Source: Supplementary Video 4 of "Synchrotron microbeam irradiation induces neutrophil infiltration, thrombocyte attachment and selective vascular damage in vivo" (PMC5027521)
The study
The authors irradiate partly amputated, regenerating tail fins of adult zebrafish with single narrow synchrotron X-ray beams of different widths, and examine blood vessels, blood cells and tissue. Separate work in fish not described as irradiated characterises blood cells that carry the fli1a reporter.

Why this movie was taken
It appears to belong to the reporter comparison in living, anaesthetised, agarose-mounted zebrafish 5 days after fertilisation, imaged by confocal microscope in the posterior caudal vein. The double-transgenic fish carry CD41:GFP (green, a thrombocyte marker) and fli1a:RedX (red, endothelial cells and some blood cells). The supplied frames show one panel, red over a grey transmitted-light image; whether the green channel is included is unsure. Scale bar 10 µm; frame interval not stated.

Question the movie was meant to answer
Which of the two reporters, one, both or neither, do individual cells in the bloodstream carry as they pass through the vein?

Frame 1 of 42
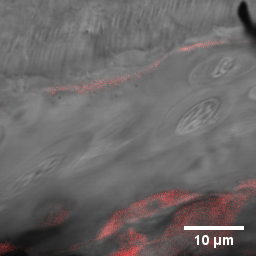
The posterior caudal vein carries blood back from the tail of this 5-day-old larva, a single endothelial layer enclosing nucleated blood cells. Striated trunk muscle lies along its dorsal side, and the tissue beneath it is probably the caudal haematopoietic tissue, which at this age houses blood progenitors among venous endothelium. fli1a:RedX labels endothelium and some blood cells, whereas CD41:GFP marks thrombocytes, the fish counterpart of platelets, and in other work also early blood progenitors at lower levels. The test is which reporters each passing cell carries; no CD41 signal is evident here, but that channel may not be included.

At the start, the dorsal endothelium is stretched into a thin fli1a-positive sheet under the muscle, while the ventral fli1a-positive cells are thicker, one bulging toward the lumen around a small unlabelled area. Within the lumen, oval cells with coarsely textured nuclei are most likely erythrocytes; they are essentially fli1a-negative, apart from a few scattered specks near one nucleus. Smeared profiles between them could be cells moving during the scan or lying out of focus. A rounded, weakly fli1a-positive profile near the ventral wall could be a blood cell or obliquely cut endothelium; whether it moves will help decide.

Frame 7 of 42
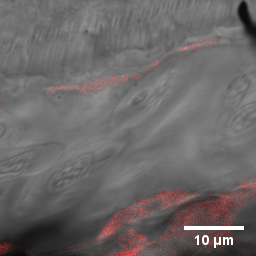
Blood keeps streaming through the vein fast enough that nearly every cell is replaced from one frame to the next, so the flow direction can't be read. The likely exception is a blurred, rounded profile about 6 µm across, which from the second frame on recurs at almost the same place above the ventral endothelium while sharper cells pass over it. It is probably a slow or held blood cell outside the focal plane; it shows no clear fli1a signal there, so its reporter status is open. The weakly fli1a-positive profile by the ventral wall was gone by the second frame while the endothelium around it stayed put, so it was most likely a circulating blood cell of unknown lineage.

Most passing cells are probable erythrocytes with little or no fli1a:RedX. One midway through the interval carried a compact fli1a-channel spot beside its nucleus, and a cell now under the dorsal wall holds a small oval inclusion with faint specks. These may be reporter remnants from fli1a-expressing progenitors, packed into vesicles, or autofluorescence; they don't show active expression. Passing cells look drawn out and rounder by turns, often in alternate frames, as pulsing flow during the scan would produce; the cells themselves need not differ.

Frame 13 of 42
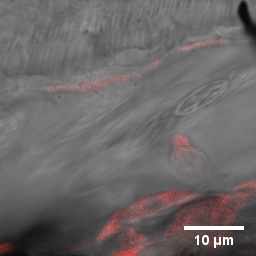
A rounded fli1a-positive cell now lingers in the lumen just above the ventral endothelium while the other blood cells stream past. It probably did not arrive in this interval: the blurred, slow profile noted earlier lay just upstream, and it seems to come into focus here. Scattered fli1a-channel specks appear there first, behind a passing erythrocyte-like cell, then a dim, almost unlabelled outline. Over the next two frames the cell gains a strongly fli1a-positive cap facing the mid-lumen. That brightening is too abrupt for new reporter synthesis; the cell more likely rotated or drifted into the focal plane.

Its body, about 6 µm across, is only faintly labelled, so a large nucleus may fill it and push reporter-bearing cytoplasm into the cap, which could be a uropod-like protrusion or a bleb. It is not fully arrested: it creeps about 0.5 µm per frame along the vein and toward the ventral wall. So slow a drift in fast blood suggests weak adhesion, probably to endothelium just outside the focal plane, as leukocytes, thrombocytes and haematopoietic progenitors show in other work. It carries fli1a:RedX without visible CD41:GFP, but that channel may be missing, so its identity remains open. Passing erythrocyte-like cells remain essentially fli1a-negative.

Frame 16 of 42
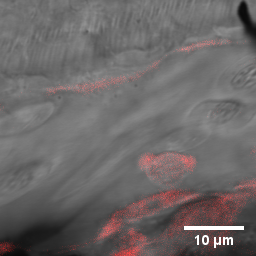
The fli1a-positive cell is creeping along the vein and settling toward the ventral endothelium, while the erythrocyte-like cells are still replaced at every frame. It shifts only about 3-4 µm in three frames, and its lower pole now almost touches the wall. Such slow travel in fast blood suggests a cell held by weak, renewable adhesions, rolling or crawling, as leukocytes and progenitors do in other work.

Its outline also changes. The single cap moves to one shoulder, an unlabelled blood cell lies against the other, and by the next frame a second fli1a-rich lobe has formed there and persists, widening the cell to about 9 µm. Rolling could carry the cap sideways, but two lobes fit better with protrusions, or cytoplasm displaced around a large nucleus; a change of focal plane could contribute. This weakens my single-uropod idea.

A faint fli1a-positive patch at the lumen's edge in the last two frames may be another slow cell. CD41:GFP remains undetected.

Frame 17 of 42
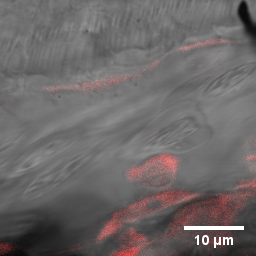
The fli1a-positive cell now looks more like it is rolling than crawling. It travels about 2-3 µm further along the ventral endothelium in one frame, faster than its earlier pace, and its two fli1a-rich lobes turn together: the leading one dips toward the wall while the trailing one rises toward the mid-lumen. That is the rotation expected if adhesions hold the wall side back while blood pushes the exposed side, although reshaping or a shift in focal plane could mimic it. If so, its drift gives the local flow direction.

An unlabelled erythrocyte-like cell with an elongated nucleus lies against its lumen face and may help push or deform it as it squeezes past.

The faint patch at the lumen's edge has become a rounded profile with a fli1a-bright spot and a dimmer body, entering behind the first cell. This strengthens the idea of a second slow, fli1a-positive blood cell. CD41:GFP remains undetected.

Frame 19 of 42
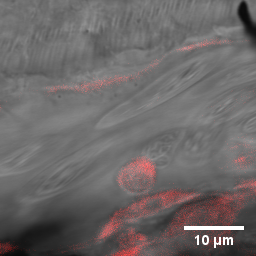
The slow fli1a-positive cell has drawn in its leading lobe and rounded up while still hugging the ventral endothelium. It narrows from about 9 to 6-7 µm over two frames and advances roughly 1.5 µm per frame, leaving one fli1a-rich cap on its trailing, lumen-facing shoulder. The cap hardly turns, although rolling that far without slipping should rotate so small a cell by tens of degrees. I therefore withdraw rolling as the favoured reading; crawling, or sliding with adhesions breaking and re-forming, fits better. The lobe was probably a transient protrusion or flow-induced deformation, though tilting out of focus could also hide it.

The second fli1a-positive profile stayed nearly still for one frame, then moved 1-2 µm the same way, supporting a slow blood cell and a shared flow direction. An unlabelled erythrocyte-like cell now abuts the first cell's cap, perhaps deflected around it, while others stream past. CD41:GFP remains undetected.

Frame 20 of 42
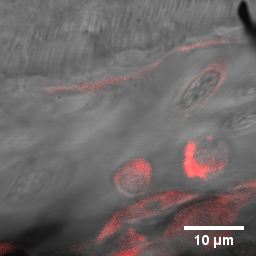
A second strongly fli1a-positive blood cell now sits just behind the first. It is probably the slow profile from the previous frame, carried about 6 µm downstream and brought into focus, though that is a larger step than before and a newly arrived cell is possible. About 7-8 µm across, it holds intense fli1a:RedX in a crescent on its downstream and wall-facing side, plus a small separate spot. The rest is dim, so a large nucleus or vacuole probably confines the reporter-bearing cytoplasm to the edge. The first cell creeps less than 1 µm and keeps its cap, still favouring adhesion, while its erythrocyte-like neighbour has been swept away.

Near the dorsal wall, a cell with an elongated, coarsely textured nucleus carries weak fli1a-channel signal in its cytoplasmic rim. I should therefore qualify "essentially negative": some erythrocyte-like cells are weakly positive, perhaps through long-lived reporter inherited from progenitors, or autofluorescence. CD41:GFP remains undetected.

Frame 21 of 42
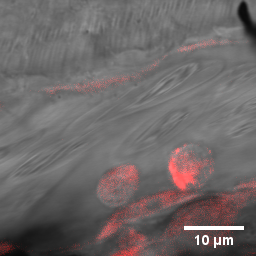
Blood drag is now probably moving both strongly fli1a-positive cells, because each advances about 3 µm in the same direction along the unmoving ventral wall and the gap between them barely changes. Independent crawling would rarely match so closely, so I now favour a passive slide, with weak adhesions slowing both cells, over crawling. A pulse of faster flow could explain the step: erythrocyte-like cells in mid-lumen look more drawn out than in the last frame, which in a scanned image suggests higher speed.

The leading cell follows the wall's slope and keeps its cap on the trailing, lumen-facing shoulder, so there is still no clear rolling. The second cell has settled until its most fli1a-rich edge nearly touches the endothelium. Reporter now also covers part of its formerly dim interior, probably because the cell turned or shifted in focus.

The weakly fli1a-positive erythrocyte-like cell is gone, and those now passing show little signal. CD41:GFP remains undetected.

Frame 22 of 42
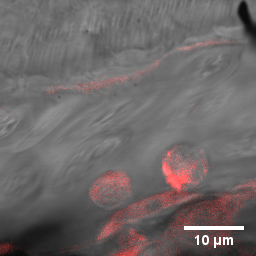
Both fli1a-positive cells slow together, which supports blood drag as the shared driver. Each slides only about 1-1.3 µm further downstream, against about 3 µm in the previous interval, and their spacing hardly changes. Some erythrocyte-like cells in mid-lumen now look less drawn out, as expected if the faster pulse has eased, though they are different cells.

The second cell keeps its fli1a-rich crescent on the downstream, wall-facing side, with a tapered point touching or nearly touching the endothelium. Over roughly 4 µm in two frames, rolling without slip should have turned it by about 60 degrees, so it too seems to slide. That point could be an adhesive contact, but this optical section cannot show a bond. The leading cell becomes rounder and its trailing cap blends into more even labelling, probably because the protrusion relaxed or the cell tilted.

Both remain fli1a-positive without detectable CD41:GFP; most passing erythrocyte-like cells show only isolated specks or none.

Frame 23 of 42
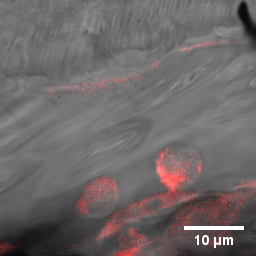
The two fli1a-positive cells now move unequally, so blood drag alone no longer explains their matched steps; each cell's hold on the wall probably matters too. The leading cell slides about 2.5 µm down the endothelial slope while the second advances only about 1 µm, widening their gap by roughly 1.5 µm. Passing erythrocyte-like cells look more drawn out again, which hints at faster flow, yet the second cell did not speed up. It may be held more firmly, or the leader may have lost some adhesions or sit in faster flow.

The second cell's fli1a-rich point still meets the endothelium and travels with the body without turning, as a sliding contact would rather than a fixed anchor. The leader lengthens slightly downstream, and its wall-facing side now holds a dim area, perhaps the nucleus brought into the section by a tilt or stretch.

CD41:GFP remains undetected in both cells.

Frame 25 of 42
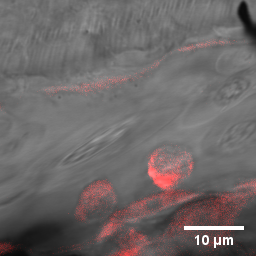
The two fli1a-positive cells reverse roles: the leader almost stalls beside the downstream slope of the endothelium, while the follower keeps a steady pace. The leader moves only about 0.5 µm and then less, after its 2.5 µm step. The follower slides about 0.7 µm per frame, so their gap narrows again. Erythrocyte-like cells are rounder and sharper midway, suggesting slower flow, and one is drawn out again at the end, yet the follower barely changes pace. Local adhesion or slower near-wall flow therefore probably matters more than mid-stream speed.

The follower's crescent now lies more toward the wall, its downstream marks have dipped and its upstream rim spot is slightly raised. This suggests a turn of perhaps 10-20 degrees in the rolling direction, so its motion may mix sliding with some rolling, though a focus shift could mimic this. Its wall-facing point has become blunter. The leader's dim wall-facing area persists, compatible with a nucleus.

CD41:GFP remains undetected.

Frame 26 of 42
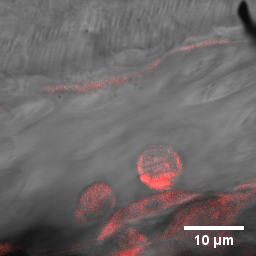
The follower now seems to roll as well as slide along the ventral endothelium. It advances about 1.8 µm, more than twice its recent pace, while its fli1a-rich crescent swings from the downstream shoulder to the wall-facing side and its upstream rim signal rises slightly. I estimate a turn of about 20 degrees; rolling without slip over that distance would give nearly 30. Together with the smaller turn in my last note, this shifts the balance from pure sliding toward rolling with some slip, although a focus change could contribute.

Its dim interior is now more clearly ringed by reporter, fitting a large nucleus that confines labelled cytoplasm to the rim, though a vacuole remains possible. The leader scarcely moves and keeps its dim wall-facing area, so the gap closes by about 1.5 µm. Its stall while the mid-stream cells look smeared and probably fast favours local adhesion or wall geometry as the brake. Neither cell shows detectable CD41:GFP.

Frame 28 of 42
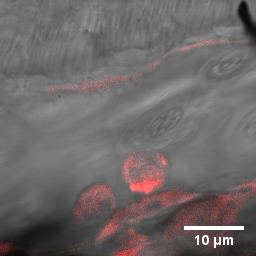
The follower advances in a stop-and-go way that fits rolling with slip better than pure sliding. It moves only about 0.2 µm in the first frame with almost no turn, then about 2.4 µm in the next, when its upstream rim spot rises and its fli1a-rich crescent swings under the body. I estimate a turn of 15-20 degrees, against nearly 40 for rolling without slip. Because the turn comes with the step and not during the pause, drag rotating a loosely held cell is likelier than focus drift, though reporter fills more of its interior and some tilt probably adds to the change.

The pause and jump would suit adhesions that hold, then give way. An erythrocyte-like cell with a coarse, unlabelled nucleus lies just above it and may have nudged it.

The leader scarcely moves, so their separation closes by about 2 µm, again pointing to local braking. CD41:GFP remains undetected in both; the passing cells show almost no fli1a:RedX.

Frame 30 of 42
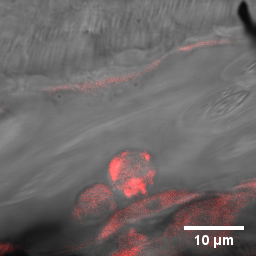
Pulsing blood flow now probably contributes to the follower's stop-and-go advance. It shifts only about 0.2 µm while several erythrocyte-like cells look round and sharp, as in slower flow, then moves about 2 µm when the stream looks smeared and drawn out. Adhesions giving way, my earlier explanation, may therefore not be the only trigger.

During the step its upstream rim spot rises by roughly 20 degrees, against about 30 for rolling without slip. A second intense fli1a-rich patch appears on its downstream face, where labelling had been weak. In-plane rolling cannot supply it; out-of-plane rotation or redistributed cytoplasm is likelier than new synthesis. The wall-facing patch becomes ragged, possibly as small protrusions or tethers.

The follower moves forward rather than down the endothelial slope, so its gap from the wall widens slightly, and it now nearly touches the almost motionless leader. The leader's hold apparently persists through the faster flow. CD41:GFP remains undetected; one erythrocyte-like cell carries faint fli1a-channel specks.

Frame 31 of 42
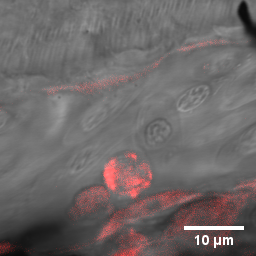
Drag from the passing blood now seems to turn the follower more than it carries it. It advances only about 0.8 µm, enough for roughly 12° of rolling without slip. Its downstream fli1a-rich patch turns by about that much, but its upstream rim spot swings some 30° over the top of the cell. The wall-facing patch spreads upstream, also in the rolling direction. Because the marks turn unequally, out-of-plane rotation or reshaping of the cytoplasm probably contributes. Rolling with slip no longer fully describes the motion; shear may be spinning a cell whose path is blocked.

The leader resumes a small slide of about 0.6 µm, keeping its spacing from the follower. A gentle push through contact could explain this, as could shared drag or a loosened hold. Several erythrocyte-like cells look sharp, one with a round nucleus, suggesting slower flow, so the turn needs no fast pulse. They carry almost no fli1a signal beyond faint specks in one near the dorsal wall; CD41:GFP remains undetected.

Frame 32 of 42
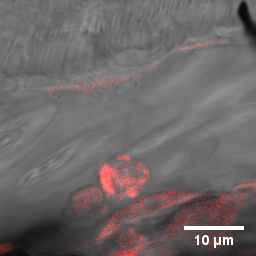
The two fli1a-positive cells now creep downstream as a pair, which suggests that the leader sets the pace and the follower turns behind it. Each advances about 0.6 µm and they stay nearly in contact, even though the mid-stream cells look strongly smeared, as in faster flow. A fast pulse is therefore not enough to produce the 2 µm steps seen earlier, and braking by the leader or by the follower's own adhesions probably limits the response.

The follower's upstream rim spot, downstream patch and wall-facing patch all shift in the rolling direction by roughly 5-15°, against about 8° for rolling without slip. That agreement weakens my last idea of a blocked cell spinning in place. Slow rolling fits this step, though at this size tilt or small reshaping could account for part of it. A narrow gap still separates it from the endothelium in this section, so any supporting contact may lie out of plane.

CD41:GFP remains undetected in both cells, and the passing erythrocyte-like cells show almost no fli1a:RedX.

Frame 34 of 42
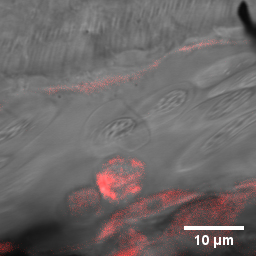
Drag now turns the follower more than it carries it, so the spinning-in-place idea I weakened last time regains support. The follower pauses for a frame with little turn, then slides about 0.7 µm downstream and slightly toward the endothelium, enough for roughly 10° of rolling without slip. Its upstream and wall-facing fli1a-rich patches swing about 20-30° in the rolling direction, while the downstream patch turns less and broadens inward, so reshaping or tilt probably adds to the rotation.

The leader is also nearly still for one frame, then moves only about 0.4 µm. It looks narrower, dimmer and more squared off, perhaps squeezed by the follower, perhaps tilting out of focus.

Most erythrocyte-like cells are sharply outlined, suggesting slower flow. A broad one passes just above the follower and may have pressed it toward the wall. One small oval cell with a smooth central ring carries neither reporter visibly, so its shape alone cannot identify it. CD41:GFP remains undetected.

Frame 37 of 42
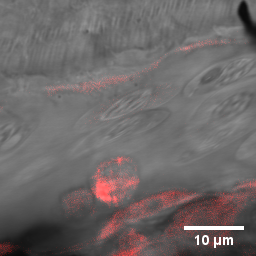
The follower now clearly spins faster than it travels, so the leader or its own adhesions still restrain its advance while blood drags its exposed side around. Over three frames both fli1a-positive cells slide only about 0.9 µm downstream in small steps, with their spacing unchanged. Rolling without slip would turn the follower about 13°, yet its upstream rim spot passes about 35° over the lumen-facing side, its upstream patch near the wall rises about 30°, and its main downstream patch swings about 20° toward the wall. Because all three marks turn the same way, whole-cell rotation now seems more likely than cytoplasmic reshaping, although their unequal angles leave room for some tilt. Such excess spin suggests weak or slipping contacts, including with the leader.

One erythrocyte-like cell in mid-lumen carries sparse fli1a-channel specks around its unlabelled nucleus, again suggesting inherited reporter or autofluorescence; its neighbours are nearly negative. CD41:GFP remains undetected.

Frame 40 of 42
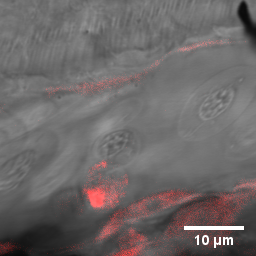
Both fli1a-positive cells now slide downstream together, about 1.7 µm over three frames or nearly twice their previous pace, which suggests their hold on the wall is easing. The follower's rim spot and main fli1a-rich patch both turn 15-20° in the rolling direction, against roughly 25° for rolling without slip, so the excess spin I described last time has gone.

Most of that turn comes in the first two frames. In the last, the follower moves nearly 1 µm downstream and toward the ventral side with almost no rotation, while an erythrocyte-like cell lies against its lumen face and the follower's outline there looks flattened. That cell probably presses or nudges it forward, although overlap in depth could mimic the flattening. Several passing cells look sharp then, so a fast pulse is not needed.

The leader fades while its outline remains and the endothelial signal stays steady, so it is probably leaving focus rather than losing reporter. CD41:GFP remains undetected.

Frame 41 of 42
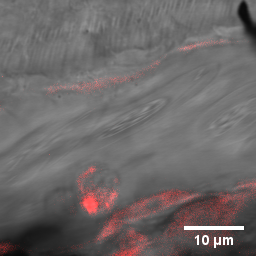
The pair speeds up again, with the follower sliding about 1.3 µm downstream and slightly ventrally and the leader about 1.2 µm. This is roughly twice their recent average and supports an easing hold on the wall. Mid-lumen erythrocyte-like cells look strongly drawn out, so faster flow is a likely driver. The follower's rim spot and main fli1a-rich patch turn only about 8-15° in the rolling direction, against about 20° for rolling without slip, so it moves by partial rolling with slip.

The erythrocyte-like cell above the follower has gone, and the follower's lumen face looks round again. That fits release from a brief indentation, although removal of an overlapping cell would look the same; either way, continued pushing isn't needed for this step. The newly exposed unlabelled, faintly textured compartment, partly rimmed by reporter, favours a large nucleus over a vacuole. The leader keeps only faint specks inside its outline, probably because it is still leaving focus. CD41:GFP remains undetected.

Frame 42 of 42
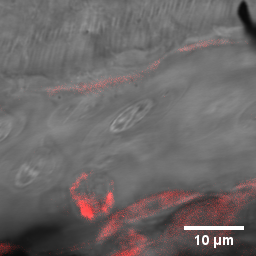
Both fli1a-positive cells keep sliding along the vein wall as a pair. The follower moves about 1.2-1.4 µm downstream and ventrally with little rolling: its main patch turns only about 5° and its rim arc hardly at all, against roughly 20° for rolling without slip. Several erythrocyte-like cells, with little or no fli1a:RedX, now show sharply outlined nuclei, suggesting slower flow. I therefore give less weight to faster flow as the driver and more to weakened adhesion. The leader is almost unlabelled now, but its faint outline, with a few remaining specks, has advanced about 1 µm and still lies just ahead of the follower. This supports departure from focus over being swept away, and means the follower's slide does not come from an emptied path.

Reporter is now sharper along the follower's rim, with a stronger upstream, wall-facing patch and less signal inside. Tilt or shape change explains this better than new synthesis, and a large nucleus still fits the unlabelled compartment.

The movie shows fli1a-positive blood cells, but without confirmed CD41:GFP imaging it cannot establish whether they carry both reporters.

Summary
The posterior caudal vein returns blood from the tail through a tube of fli1a-positive endothelium that keeps its shape throughout. Most cells in it are probably nucleated erythrocytes, replaced at nearly every frame and carrying little or no fli1a:RedX. They look drawn out and rounder by turns, often in alternate frames, as pulsing flow would produce. A weakly positive cell near the ventral wall left by frame 2. A blurred, slow profile above the ventral endothelium from about frame 2 was probably already the first fli1a-positive cell, out of focus; it sharpened and showed its labelled cap at frames 8-11. A second was evident by frame 20. Both then moved downstream at roughly 0-3 µm per frame, far slower than the stream, probably because weak, renewable adhesions resisted drag.

The leader nearly stalled at frames 24-30. The follower rolled with slip, closed on it by frame 30, then turned more than it travelled at frames 34-37, probably because its path was partly blocked. Both sped up from frames 38-41. By frame 42 the leader had almost lost its signal, most likely by leaving focus, but its faint outline still moved just ahead of the follower, which slid with little rotation. The frame interval is unstated, so true speeds are unknown.

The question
The movie answers this partly. Some blood cells carry fli1a:RedX: the leader (frames 10-40) and the follower (frames 20-42), seen together at frames 25 and 32. Most erythrocyte-like cells have little or no fli1a signal (frames 1, 25, 42); a few show specks, and one near frame 20 had a weakly positive rim.

No CD41:GFP signal was detected in any frame, but that channel may not be shown. The movie therefore cannot separate fli1a-only from double-positive cells, show CD41-only cells, or confirm cells with neither reporter. It also cannot establish whether the fli1a-positive cells are thrombocytes, leukocytes or progenitors. In other work a fli1 reporter labels circulating thrombocytes (PMC3388482), and weak CD41:GFP marks stem and progenitor cells (PMC4742565), so fli1a signal alone does not exclude either.

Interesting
First, both strongly fli1a-positive cells linger at the ventral wall while erythrocyte-like cells stream past. This could reflect selective adhesion, perhaps of progenitors or leukocytes near haematopoietic tissue. The leader's steps up to its stall tended to be larger when passing cells looked drawn out, so pulsing drag probably paces it; the link is weaker for the follower. I am fairly sure they are slow, but unsure why, with only two cells. Fast volumetric imaging with lineage reporters and selectin or integrin inhibition would test it.

Second, the follower's rotation and travel uncouple: it rolls with slip, over-rotates behind the leader, then slides although the leader is still ahead. This could mean that crowding and changing contacts share control with flow. My confidence is moderate, because tilt can mimic rotation. Fast 3D tracking with flow measurements, with and without a neighbour, would help.

Third, some erythrocyte-like cells carry fli1a-channel specks or a weak rim. These could be reporter inherited from progenitors, or autofluorescence; confidence in the origin is low. Reporter-negative siblings imaged identically, plus photoconvertible lineage tracing and fli1a transcript detection in sorted erythrocytes, would distinguish them.

